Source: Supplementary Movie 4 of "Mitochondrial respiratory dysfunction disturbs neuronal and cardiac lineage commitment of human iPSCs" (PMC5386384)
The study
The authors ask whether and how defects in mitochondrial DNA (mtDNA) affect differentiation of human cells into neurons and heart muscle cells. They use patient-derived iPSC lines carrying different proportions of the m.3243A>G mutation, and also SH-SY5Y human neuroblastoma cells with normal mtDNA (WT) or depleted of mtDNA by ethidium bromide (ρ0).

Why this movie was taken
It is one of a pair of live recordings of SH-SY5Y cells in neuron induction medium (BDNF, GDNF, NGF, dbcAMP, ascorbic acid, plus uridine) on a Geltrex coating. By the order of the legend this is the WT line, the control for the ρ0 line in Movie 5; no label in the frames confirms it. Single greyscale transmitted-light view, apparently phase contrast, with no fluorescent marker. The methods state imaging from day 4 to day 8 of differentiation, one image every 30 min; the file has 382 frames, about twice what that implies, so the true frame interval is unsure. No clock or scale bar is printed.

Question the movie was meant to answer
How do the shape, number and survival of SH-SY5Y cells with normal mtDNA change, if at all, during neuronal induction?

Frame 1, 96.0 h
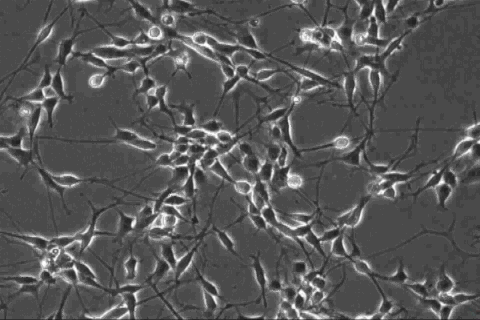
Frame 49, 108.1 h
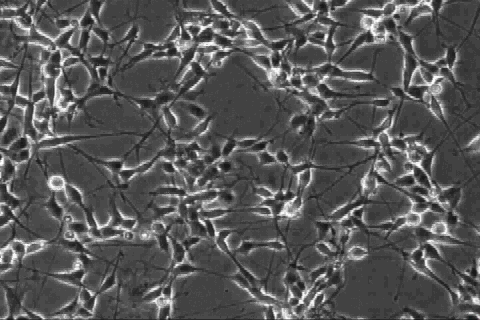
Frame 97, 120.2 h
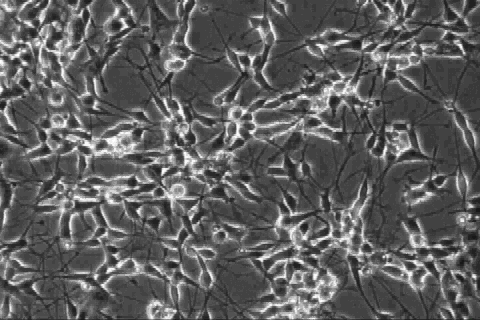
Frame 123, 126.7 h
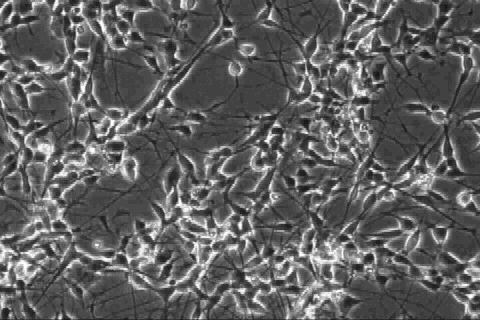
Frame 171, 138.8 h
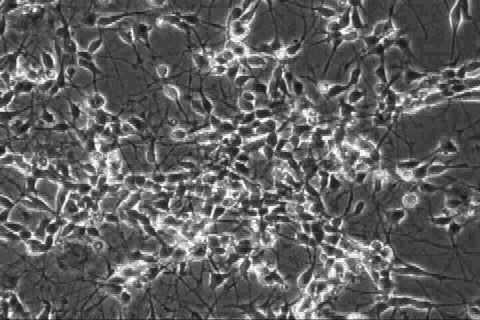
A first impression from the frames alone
One aggregate holds nearly the same place for about 69 h while the surrounding network turns over, then disperses within about 2 h. Seen: a bright, piled-up group is already at this site at 96 h. It recurs there in most sampled frames up to 164.5 h (for example 98.5, 112.4, 120.2, 128.8, 139.8, 154.0 and 159.0 h), with only slight sideways drift, while nearby clearings and bundles come and go. By 166.6–167.3 h ordinary spread cells and processes occupy the site. My earlier notes treated it as a late feature and missed that it is there from the first frame. Inference: it may be an adhesion hub that anchors tension in the network, a clone with strong cell–cell adhesion, or cells held by a local defect in the Geltrex. Its loss falls close to the opening of large upper-centre and right-hand clearings, so release of an anchor might redistribute tension; the timing is only a correlation.

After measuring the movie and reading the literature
Moving cells pile beside one nearly fixed object
One bright heap of neuroblastoma cells seems to stay put for about three days, but what is shown to stay put, for about a day and a half, is a small flat granular object under its edge while the cells beside it rearrange, and the apparent break-up is a partial thinning that fills in again.

What is not shown comes first: no cell was tracked, the cause of the heap is untested, and everything below concerns one site in one movie.

SH-SY5Y cells in this movie rarely sit still: bundles form and gaps open for four days. The first reader noticed one bright heap near the lower edge that seemed exempt, then thought it broke up within two hours and released tension into the network.

The persistence is real. The site is among the brightest fifth of the field in 130 of 137 time points before frame 280, and in 48 of 49 before frame 104; windows placed wholly above the object described below score lower, 87-109 of 137, but still far above the typical 16%. The mtDNA-depleted culture has no such site from the start.

What stays in place, however, includes a small, dull, granular object under the heap's lower right edge. Images look the same there while bright cells above it rearrange. In a scan of 2,850 positions, the only seven that stay alike through the early movie all lie at this spot; the other culture has none. It is fixed within about a pixel for some 36 h and perhaps 50 h. Against a permanently fixed object, the best match after frame 200 lies about 6 px to the right, and after frame 250 it is lost. The cell pattern above it changes quickly but is steadier than elsewhere, so some members may be residents. My best reading, at about 55%, is that the object collects passing cells. An ordinary long-lived heap that happens to lie beside it remains a serious rival, since later heaps elsewhere last nearly 40 h with no object seen.

The ending was partly misread. Brightness drops over several hours to a low near 166 h and recovers by about 173 h, with some piled cells left at the low point. The first reader is right that the upper part of the heap goes: windows there seldom or never regain their rank. Two clearings open at that time, but the right-hand one was as open at frames 167-175 while the heap was bright, and across the movie heap loss and clearing do not go together at any lag to 6 h. Anchor release rests on one coincidence.

The paper passages and figures I read do not mention the site. Substrate limits that place neuronal clusters are known on engineered patterns (PMC3222678). What is left as new is one unreplicated example, useful mainly as a caution. Nuclear labels and a view of the bare coating would settle it.

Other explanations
(1) The object is a living flat S-type cell: 0.15, a sub-case of the best explanation, not additional. For: SH-SY5Y contains large, flat, strongly adherent S-type cells (PMC12289780); a 6 px creep after frame 200 would suit a cell better than a coating clump. Against: no nucleus or ruffling resolved; immobile to 1 px for some 36 h.
(2) Ordinary long-lived heap that happens to lie beside an object: 0.3. For: later heaps at x=110,y=210 and x=330,y=120 have top-decile runs of 77 and 75 originals without any object seen. Against: this one is present from frame 1.
(3) Stable adhesive clone: 0.1. For: higher image similarity than elsewhere at all lags to 8 h up to frame 199. Against: visible rearrangement. Not excluded without tracking.
(4) Tension anchor whose release opens clearings: 0.03. For: one coincidence at frames 276-282. Against: the right region was as open earlier with the heap present; no negative correlation at lags 0-6 h.
(5) Edge or compression artefact: under 0.05. The last rows do hold fixed edge texture, but the body has structure up to 20 px above them and the same scan finds nothing like it in Movie 5.

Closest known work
PMC3222678 (opened in passages), nearest: hippocampal neurons on patterned islands migrate into soma clusters set by geometry, with neurite tension proposed. Same: substrate limits place soma clusters. Differs: engineered pattern, primary neurons, no chance object. Left as new: only one unreplicated example in SH-SY5Y, cause untested.
PMC12289780 (opened in passages): flat, strongly adherent S-type cells in SH-SY5Y; a candidate for the object. No heaps around them in the passages read.
PMC8334291 (abstract only): S-type cells protect N-type cells in coculture.
PMC10409706 (abstract only): GSKIP knockout makes SH-SY5Y aggregate; genotype, not site.
Six searches showed no paper on neuroblastoma cells gathering at a chance object.

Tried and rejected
The body as fixed to the end: rejected, the zero-offset match fails after about frame 200. My earlier claim of about 50 h within 1 px is narrowed to about 36 h certain, because the wider search is ambiguous in frames 150-200. The first template null used the wrong frames and was replaced by checks. High-pass maxima at y=319 are an edge effect. Movement of the whole heap: bright centroid only wanders between x=311 and 330. An automatic search for other loss episodes found none, not even the visible dip at frame 280, so it failed its own positive control and counts for nothing. Stage shift after frame 200 was not tested. Cells could not be tracked at 30 min spacing.

